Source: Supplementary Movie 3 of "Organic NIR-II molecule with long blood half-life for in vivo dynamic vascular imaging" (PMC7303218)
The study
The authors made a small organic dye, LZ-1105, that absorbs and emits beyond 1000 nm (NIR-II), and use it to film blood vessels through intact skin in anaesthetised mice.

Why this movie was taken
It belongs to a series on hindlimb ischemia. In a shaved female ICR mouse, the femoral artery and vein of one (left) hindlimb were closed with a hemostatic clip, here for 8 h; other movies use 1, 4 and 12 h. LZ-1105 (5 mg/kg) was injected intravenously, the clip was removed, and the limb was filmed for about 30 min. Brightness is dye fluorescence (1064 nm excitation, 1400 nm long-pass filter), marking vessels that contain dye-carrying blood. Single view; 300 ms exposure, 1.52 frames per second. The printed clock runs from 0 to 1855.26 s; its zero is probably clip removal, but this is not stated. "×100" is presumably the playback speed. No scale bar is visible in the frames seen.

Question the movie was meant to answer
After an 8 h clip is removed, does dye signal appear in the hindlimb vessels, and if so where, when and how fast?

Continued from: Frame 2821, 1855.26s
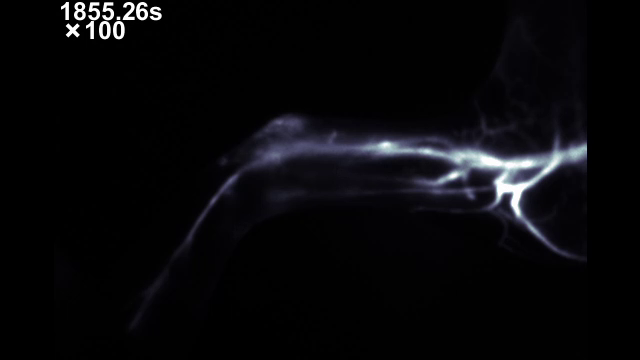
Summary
The femoral artery feeds the mouse hindlimb and the femoral vein drains it, while small collaterals can bypass a blocked trunk. LZ-1105 travels in plasma, so a vessel lights up only when dye-carrying blood enters it. At clock zero the limb was almost dark, with traces of dye in the thigh and groin. Dye filled thigh vessels during the first minute, though repeated movement obscured what was new. From about 89 s the limb lay nearly still: a knee fork was lit by 125 s, a calf vessel was clear by about 171 s, and a presumed collateral vein behind the thigh filled between about 276 and 424 s. A foot vessel held dye briefly, from about 279 to 450 s, then emptied. The proximal limb then approached a plateau by about 796 s, as far as its unsaturated vessels show, while calf filling continued slowly. From about 920 s the groin route, a knee side branch and the calf brightened almost together. A foot vessel on the earlier course became distinct by 1033 s, filled toward the toes by 1197 s and stayed lit to the end, fading most near the toes. Meanwhile, vessels around the knee dimmed and refilled. Reflow was probably weak and locally regulated, but flow speed and direction were never visible.

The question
The movie answers partly. Dye signal does appear after 8 h of clipping: in the thigh within the first minute (55.92 s), in the calf by about 171 s, around the ankle by 263 s, in the foot briefly at about 279 to 450 s, and lastingly in a foot vessel from about 1033 s (1200.66 s, still lit at 1855.26 s). Filling is therefore slow, taking minutes, and uneven. In the same study's other movies, dye lit the foot by about 20 s after 1 h of clipping and about 50 s after 4 h. After 12 h no limb vessels were seen, only vessels near the trunk edge that later faded. So 8 h falls between delay and failure, though each duration is one recording. Faint early segments at 36 to 56 s lie along the heel edge and may have been partly due to pose. Clock zero is not confirmed as clip removal, and dye is already visible then, so absolute delays are uncertain. The movie cannot separate arteries from veins, a reopened trunk from collaterals, or show capillary recovery. It also has no unclipped limb for comparison.

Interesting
1. The foot vessel took in dye at about 279 s, lost it from the ankle end by about 450 s, then refilled from ankle toward toes over about two minutes (half-filled at about 1049 s near the ankle and 1167 s near the toes). A distal artery may be closing and relaxing, or slowly clearing stagnant blood. I am sure of the filling and emptying. That it is an artery is likely, because a vessel on a similar course fills early, from ankle to toes, in the 1 h and 4 h limbs, but this is not proven. Doppler or laser speckle imaging of flow, with a vasodilator given locally, would test this.

2. A side branch behind the knee filled by 957 s, emptied by 1474 s and was lit again by 1595 s at about half its former brightness, with its neighbours in place. This suggests changing vessel tone or vein collapse rather than permanent plugging. I am confident it is reversible, but not of the mechanism. Intravital measurement of diameter and red-cell speed, with and without blocking smooth-muscle contraction, could separate these from dye-poor inflow.

3. A linked route behind the thigh and across the groin strengthened between about 276 and 533 s and persisted. Its groin part brightened again by about 60% between 907 and 967 s, as the knee side branch and distal calf began to fill. It may be a collateral vein draining the limb; I am moderately sure it is a bypass. Flow-direction imaging, brief occlusion of the route and a control limb would test this.

